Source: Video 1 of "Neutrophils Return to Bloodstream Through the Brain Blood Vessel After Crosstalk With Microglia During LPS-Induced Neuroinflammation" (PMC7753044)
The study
The authors use two-photon intravital microscopy through a cranial window over the right hemisphere of anaesthetised mice to film neutrophils and microglia in the living brain, with or without inflammation induced by lipopolysaccharide (LPS).

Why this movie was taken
It is the basic side-by-side comparison of neutrophils in the two conditions. Both panels show LysM-GFP/+ mice, in which GFP (green) is used to mark neutrophils; Texas Red dextran (70 kDa), injected intravenously, fills the blood vessels (red). Left panel: control, given PBS. Right panel: LPS (1.0 mg/kg). Injections were intraperitoneal, daily for 2 consecutive days, with imaging 6 h after injection. The methods give image stacks in 1 µm steps to a depth of 40–50 µm, acquired over 1 min. The printed clock runs from 00:00 to 50:00, apparently min:s, so about 1 min per frame. Scale bar 100 µm.

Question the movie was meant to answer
How do the number, location relative to the vessels, and behaviour of neutrophils compare between control and LPS-treated brains?

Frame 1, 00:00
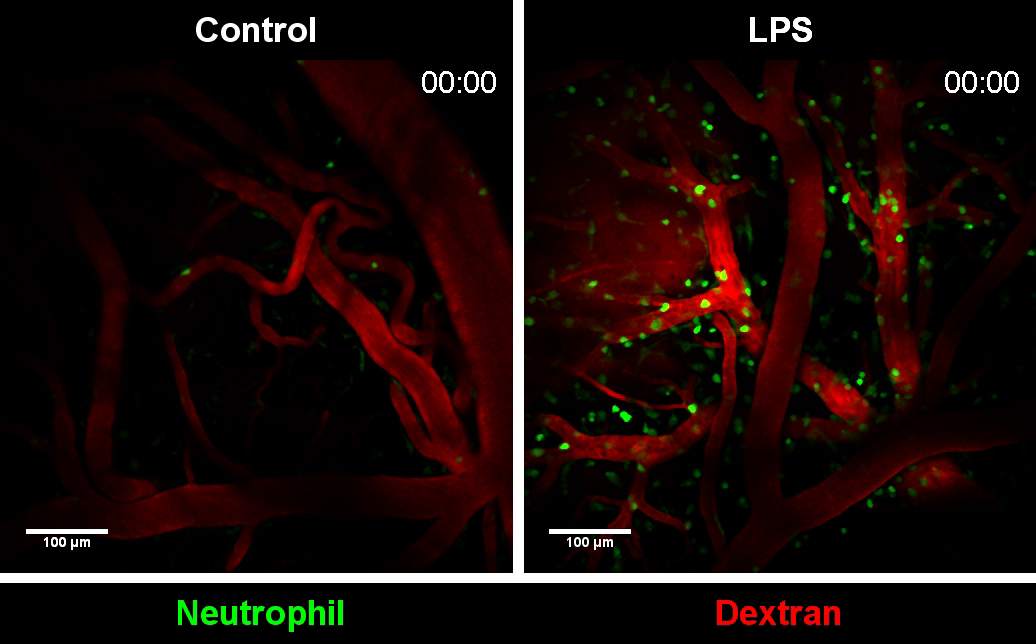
The system is the interface between blood and brain at the cortical surface: surface vessels, their barrier-forming endothelium, and the neutrophils that patrol in the blood. In a healthy brain, few neutrophils stop here, because resting endothelium displays little adhesion machinery. Systemic LPS is known to activate endothelium and leukocytes, largely through TLR4 and cytokines, raising selectins and ICAM-1 so that neutrophils roll, arrest on venule walls and sometimes cross them. The movie asks whether the cells arrest, crawl or leave, starting hours after the second dose, so recruitment is already under way.

Control vessels hold only a handful of mostly faint GFP cells, and a couple of dozen dim, often elongated cells lie between them. The LPS brain has well over a hundred, many bright and rounded. They cluster on certain branching vessels, probably venules, while the wide neighbouring trunk carries only a few faint ones, which suggests that adhesion depends on the vessel segment. Many others lie between dextran-filled vessels, so some have probably left the blood, though unfilled capillaries or meningeal layers could hold them. The dim, elongated cells present in both brains may be monocytes or resident macrophages; LysM-GFP is known to mark monocytes as well as neutrophils (PMC5865173). Free-flowing cells would be poorly captured at one stack per minute, so distinct round cells are probably slow or arrested. Dextran haze in one LPS region could mean leakage, but one frame cannot establish that.

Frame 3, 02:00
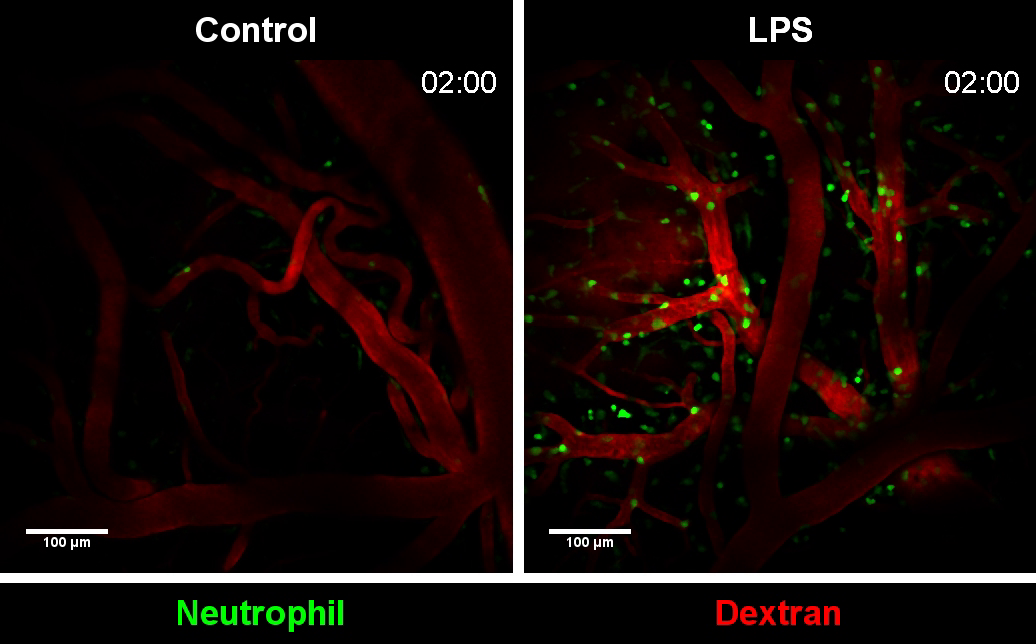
Neutrophils on the inflamed venules are now sorting into arrested and slowly crawling cells. On the LPS side, one bright cell moves about 15 µm along a venous branch toward its junction, advancing in both minutes. Another on the connected vessel shifts about 10 µm toward the vessel's side, while close neighbours barely move. This pace is far slower than blood flow or typical rolling, and fits integrin-dependent crawling on the endothelium, where LFA-1 or Mac-1 grips ICAM-1. The movie does not show those molecules. On the other LPS venule, a cell group rearranges while one bright cell below it holds its place.

The bright cluster between dextran-filled vessels stays put, so those cells are settled for now; no crossing of a wall is visible. The dextran haze does not clearly spread, giving no evidence of rapid leakage. In control, the few cells remain sparse, and one at the large vessel's edge elongates with little displacement, perhaps an adherent cell or a perivascular macrophage.

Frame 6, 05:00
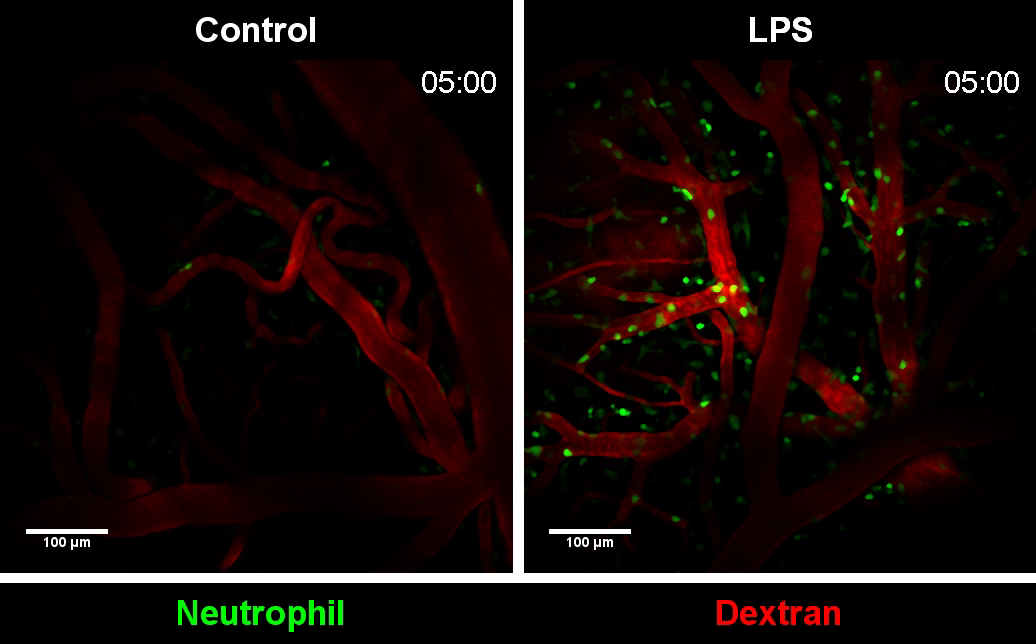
Adherent neutrophils on the LPS venules keep crawling at roughly 3–5 µm/min, and their paths suggest self-propelled movement rather than dragging by blood. On the upper venous vessel, one cell moves about 10 µm down the trunk while a neighbour slides some 6 µm to the branch's wall and stretches there against a dimmer cell. Passive carriage should send both the same way along the stream, so polarised, actin-driven crawling is likelier, though flow direction is not shown. Cells at the junction and on the end of a lower venule advance about 15 µm, the latter elongating.

A bright neutrophil has appeared on a narrow tributary that lacked one, perhaps newly captured, and the tight group on the other venule has loosened. The extravascular-looking cluster stays put, and no cell visibly crosses a wall. The dextran haze weakens while a thin capillary comes into view, suggesting a small depth shift and still no evidence of leakage.

The control cell at the large vessel's edge rounds up nearly in place, so its earlier elongation was not sustained migration.

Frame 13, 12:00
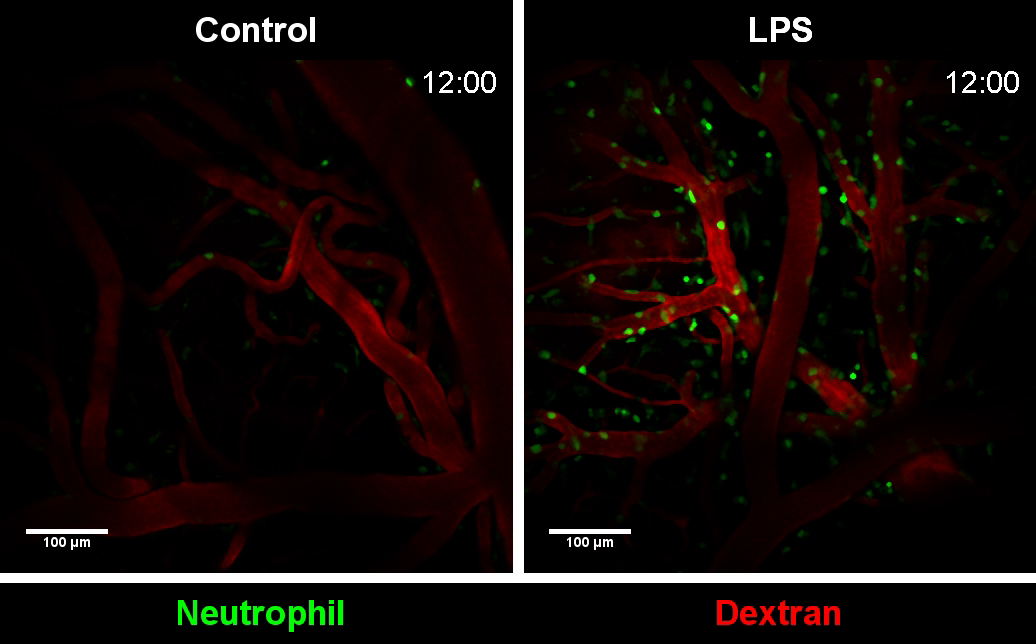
Neutrophil traffic on the inflamed venules continues as local redistribution. Bright cells packed at the LPS venous junction bunch together, then spread along its trunk-side wall. A cell in the upper trunk crawls about 18 µm toward them, or 2–3 µm/min, while an elongated neighbour mostly turns in place, as if testing directions while adherent. On the other venule, the group disperses further, leaving rounded cells beside the tributary.

Control neutrophils crawl too. One moves about 30 µm along a narrow, curving vessel, and a fainter one covers about 35 µm down a small vessel beside the oblique vein, both at roughly 4–5 µm/min, as fast as LPS crawlers. Another appears at the wide vessel's edge by 10:00 and is still there at 12:00. Inflammation therefore probably increases how many cells adhere more than it enables crawling itself, though only a few control cells show this.

Several LPS cells between vessels remain settled. Some near the lower branch wall change shape, but no crossing can be followed. Cells and vessels fade together at the lower LPS edge, so a depth shift is likelier than cell departure there.

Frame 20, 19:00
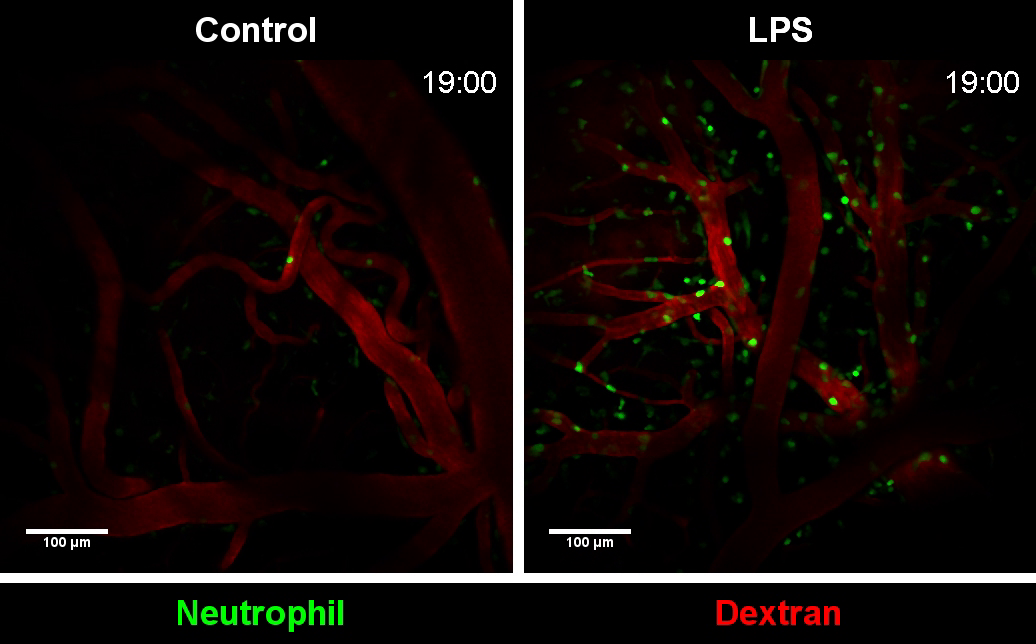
Neutrophils on the inflamed venules are now crawling sustained distances, turning the earlier shuffling into directed traffic. In the LPS trunk, one cell advances about 20 µm and another roughly 35 µm along the wall, away from the junction, while an elongated cell on the side branch approaches it. On a narrow tributary, a neutrophil stretches and travels about 40 µm; a second follows to the spot it left. Shared vessel geometry or adhesive endothelium probably guides both. Bright cells also appear on the venule segment beyond the wide trunk, either arriving or newly captured.

The wide trunk is sparsely populated but not closed to neutrophils. A faint cell crawls about 60 µm along it, near 8 µm/min, faster than the venule cells followed here. Just outside its wall, where no dextran-filled vessel is seen, a bright cell moves about 30 µm, almost all between 15:00 and 17:00, then pauses, suggesting perivascular migration.

In control, the crawling cell creeps on until 17:00. At 18:00 it is gone and a much brighter cell sits roughly 90 µm further along the same vessel: perhaps it detached and re-adhered, or a different cell was captured.

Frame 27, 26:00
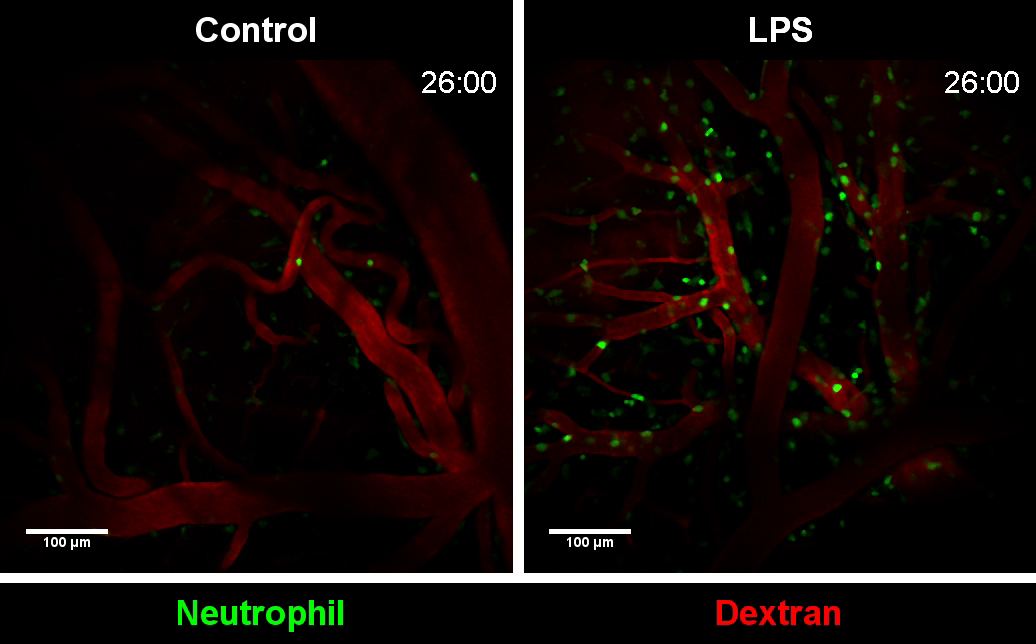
Neutrophils on the inflamed vessels remain in balanced traffic: some crawl steadily, some slow down, and others arrive or slip away. On the narrow LPS tributaries, the two cells that earlier seemed to share a path now diverge. One advances about 35 µm along its vessel, while the other takes a connecting vessel toward the larger side branch at about 5 µm/min. The common route was therefore not binding, and each cell probably steers itself, though flow may differ between branches.

The upper trunk cell creeps only about 12 µm, while a bright neutrophil has settled at the junction above it by 24:00, near the mouth of a thin side vessel. The cell just outside the wide trunk stays bright and nearly still, so its earlier run was followed by a long pause. The faint crawler on that trunk continues about 45 µm further by 24:00. Beyond the trunk, one cell crawls about 30 µm along the venule. The extravascular-looking cells beside the side branch stay put, with no visible wall crossing.

In control, the relocated cell stays attached and creeps about 12 µm. From 21:00, another crawls about 20 µm by the lower end of the oblique vein, at some 4 µm/min: stable adhesion and crawling without LPS.

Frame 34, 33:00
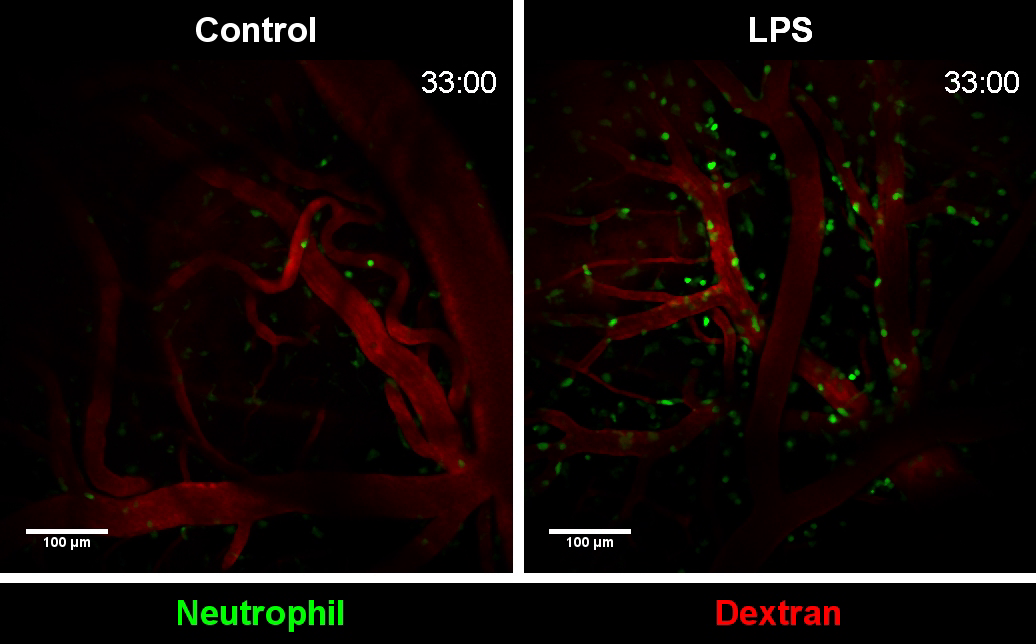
Neutrophils on the inflamed vessels keep crawling and turn into side branches as well as along main vessels. In the LPS brain, the bright cell at the upper trunk junction moves about 15 µm off the trunk by about 28:00, then rests. Its new position lies on a thin, faintly dextran-filled vessel that joins the trunk there, so it has probably entered a tributary rather than crossed the wall.

Traffic continues on several routes. The leading cell on the narrow lower tributary stretches and advances about 35 µm, slowing near that vessel's mouth. On the other venule's tributary, a cell covers about 25 µm toward the main vessel between 28:00 and 33:00. A trunk cell is slower, at about 2 µm/min, so speed varies between cells under the same LPS exposure. The cells above the side branch remain settled, and the one outside the wide trunk creeps only about 10 µm.

The control crawler advances about 20 µm, and the cell by the oblique vein's lower end about 35 µm, or 5 µm/min. At 33:00 a bright cell also appears on the wide lower vessel. Motility itself does not require LPS; cell numbers remain the clearest difference.

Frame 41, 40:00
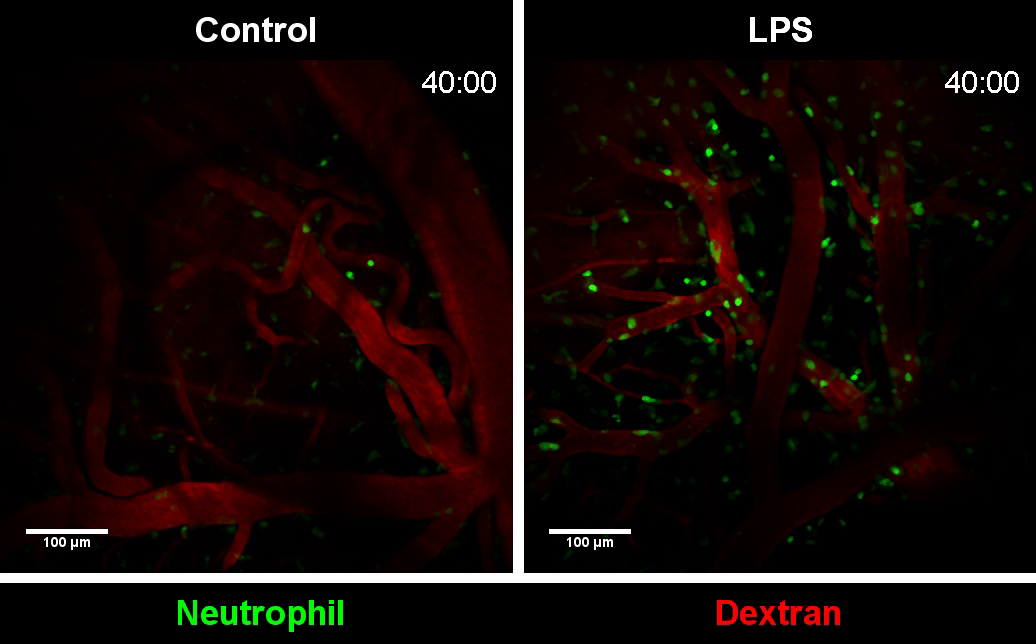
A neutrophil on the inflamed vessels now reverses along its own route. The leading cell on the narrow LPS tributary halts short of the vessel's mouth from 33:00 to 38:00, then by 40:00 has crawled about 15 µm back the way it came. Blood flow carrying it both ways is unlikely unless flow itself reversed, so the cell is probably re-polarising; cultured endothelium also lets neutrophils crawl with or against flow (PMC10503216). The cell in the thin side vessel above the trunk also moves on: it stretches along that vessel by about 38:00, then sits rounded some 15 µm further up, near its fork.

Outside the wide trunk's wall, the long-paused bright cell travels about 20 µm, mostly after 35:00, in line with perivascular migration. On the endothelium, one cell crawls about 25 µm along the other venule's tributary to its junction, and another a similar distance along the side branch toward the trunk. Bright cells accumulate where that branch joins, perhaps because slower flow or more adhesive endothelium holds them.

In control, the crawler creeps about 20 µm while two nearby cells stay fixed. A small bright group gathers on the wide lower vessel by 35:00, then crawls about 35 µm and disperses, so adhesion without LPS is sparse but not absent. Deeper capillaries are also coming into focus there, which may add faint cells to view.

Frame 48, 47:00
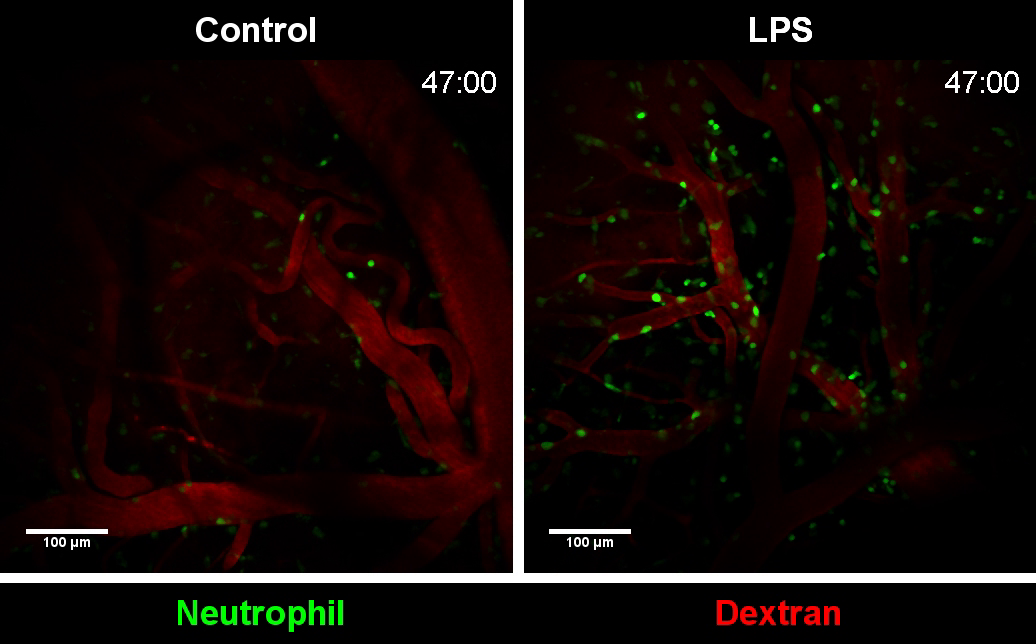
Neutrophils on the inflamed venules differ widely in speed even on neighbouring vessels. On the narrow LPS tributary above the side branch, one of two paired cells leaves its partner and travels about 80 µm toward the trunk, or roughly 11 µm/min. The partner barely moves, and another cell on the side branch covers only 20–25 µm in the same direction. The fast cell's steady minute-by-minute advance still suits crawling, perhaps with faster turnover of adhesive contacts, although flow could assist it. On the lower tributary, the cell that turned round keeps retracing its path, about 40 µm in all, so its reversal is sustained.

A bright cell from the junction crawls about 20–25 µm down the trunk wall, so that accumulation is not a fixed trap. Cells on the venule segment beyond the wide trunk line up brightly by 44:00, then thin out, indicating transient gathering. At the wide trunk's edge, the probable perivascular cell continues slowly, about 15 µm. No wall crossing can be followed.

In control, the crawler advances about 15 µm while its two neighbours remain fixed. On the wide lower vessel, several cells now creep along both walls at about 3–5 µm/min, still far fewer than on LPS venules.

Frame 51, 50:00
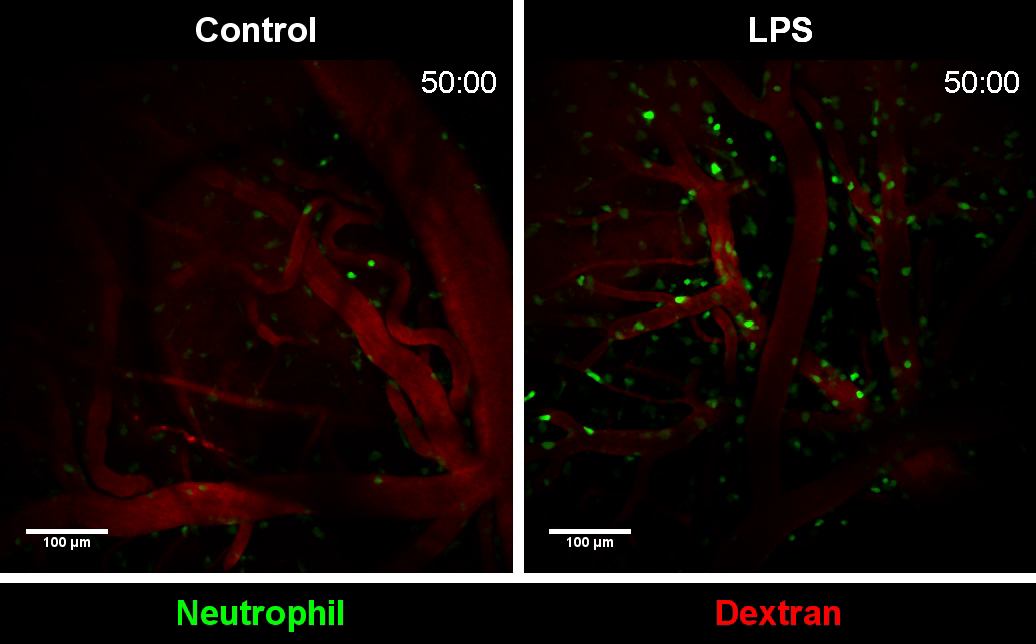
Fast crawling is not unusual on these inflamed vessels: several LPS neutrophils move at about 10 µm/min. The fast tributary cell covers about 30 µm more and elongates as it reaches the side branch. Another crawls a similar distance down the trunk toward the junction. The cell that reversed on the lower tributary travels nearly as far and is back at the vessel fork where it sat near the start of its run.

On the lower venule, a bright neutrophil enters from the edge of the field by 48:00 and advances about 20 µm, so crawling arrivals help replenish the adherent population. In the thin vessel above the trunk junction, the bright cell also turns back, shifting about 15 µm toward the trunk. The cell outside the wide trunk creeps on and dims.

The control crawler creeps about 10 µm while its neighbours stay fixed, and a few cells keep crawling on the wide lower vessel at about 4–6 µm/min. Overall, LPS is associated with many more adherent and moving neutrophils, and at least one probable perivascular one, but crawling itself occurs in both brains. No unambiguous wall crossing is seen. Diffuse dextran is present late in both fields as depth shifts, so leakage cannot be judged.

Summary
In the brain, neutrophils leave flowing blood only where endothelium lets them adhere. LPS is known from other work to raise selectins and ICAM-1, but the movie shows only cells and dextran-filled vessels. At 00:00 the LPS brain already holds well over a hundred GFP cells, concentrated on branching vessels that are probably venules, with many others between vessels. Control has a handful on its vessels and a couple of dozen dim, often elongated cells between them.

Over 50 minutes the LPS population keeps redistributing, with no obvious overall rise. Some cells stay put, while most crawlers move at about 2–5 µm/min and a few at 8–11 µm/min, on the wide trunk from 12:00 and on venules after 40:00. Groups at junctions form and disperse, and one cell crawls in from the edge of the field by 48:00. On a narrow tributary, one cell advances until 33:00, pauses, then retraces its path from 38:00. Another enters a thin side vessel at about 28:00 and turns back late. A bright cell outside the wide trunk moves, pauses and restarts, suggesting perivascular migration. Control neutrophils crawl too, on several vessels, with one unresolved jump at 18:00. Dextran haze in the LPS field fades until about 19:00 and partly returns; diffuse dextran also appears in control from about 26:00 as deeper capillaries come into view, so leakage cannot be judged.

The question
The movie answers number clearly for these two fields: LPS cells far outnumber control ones from 00:00 to 50:00, by about ten to one at the start and less later, as faint control cells come into view. Location is answered partly. LPS cells line particular vessels and many lie outside the dextran, as at 05:00 and 26:00, but unfilled capillaries, meningeal layers and overlapping depths prevent certain assignment, and LysM also marks monocytes (PMC5865173) and some macrophages. Behaviour is also answered partly. Both brains show arrested and crawling cells. Control crawlers, roughly half a dozen, move at about 2–6 µm/min, overlapping most LPS crawlers; LPS has several times more moving cells and the fastest ones. No wall crossing is unambiguous. Recruitment itself preceded imaging, and one field per condition cannot establish a general effect.

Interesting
Neutrophils crowd branching LPS vessels, while the neighbouring wide trunk holds only a few faint ones, about a third as many or fewer per area. Endothelial identity or shear could explain this, and the trunk might be an artery: after cerebral ischaemia, leukocytes adhered to pial venules and not noticeably to arterioles (PMC8818753). Yet one cell crawls over 100 µm along the trunk between 12:00 and 24:00, so adhesion there is not absent. I am confident of the pattern in this field, not its cause. Arterial labelling, flow-speed line scans and in vivo ICAM-1 staining would test it.

One bright cell follows that trunk's outer edge from 12:00 to nearly 50:00, moving at 15:00–17:00 and again after 35:00. No filled vessel lies beneath it, so the outer wall may guide cells that exited elsewhere. Confidence is moderate, because depth is unresolved. Three-dimensional tracking with labelled basement membrane and a Ly6G antibody would settle compartment and identity.

The cell that reverses in a narrow tributary (38:00–50:00) probably re-polarised, since steady flow cannot push it both ways. In culture, neutrophils crawl with or against flow, and going against it needs endothelial ICAM-2 (PMC10503216). I am confident of the reversal, unsure whether flow also changed. Measuring flow direction in that vessel, and blocking ICAM-2, LFA-1 or Mac-1 separately, would distinguish these.

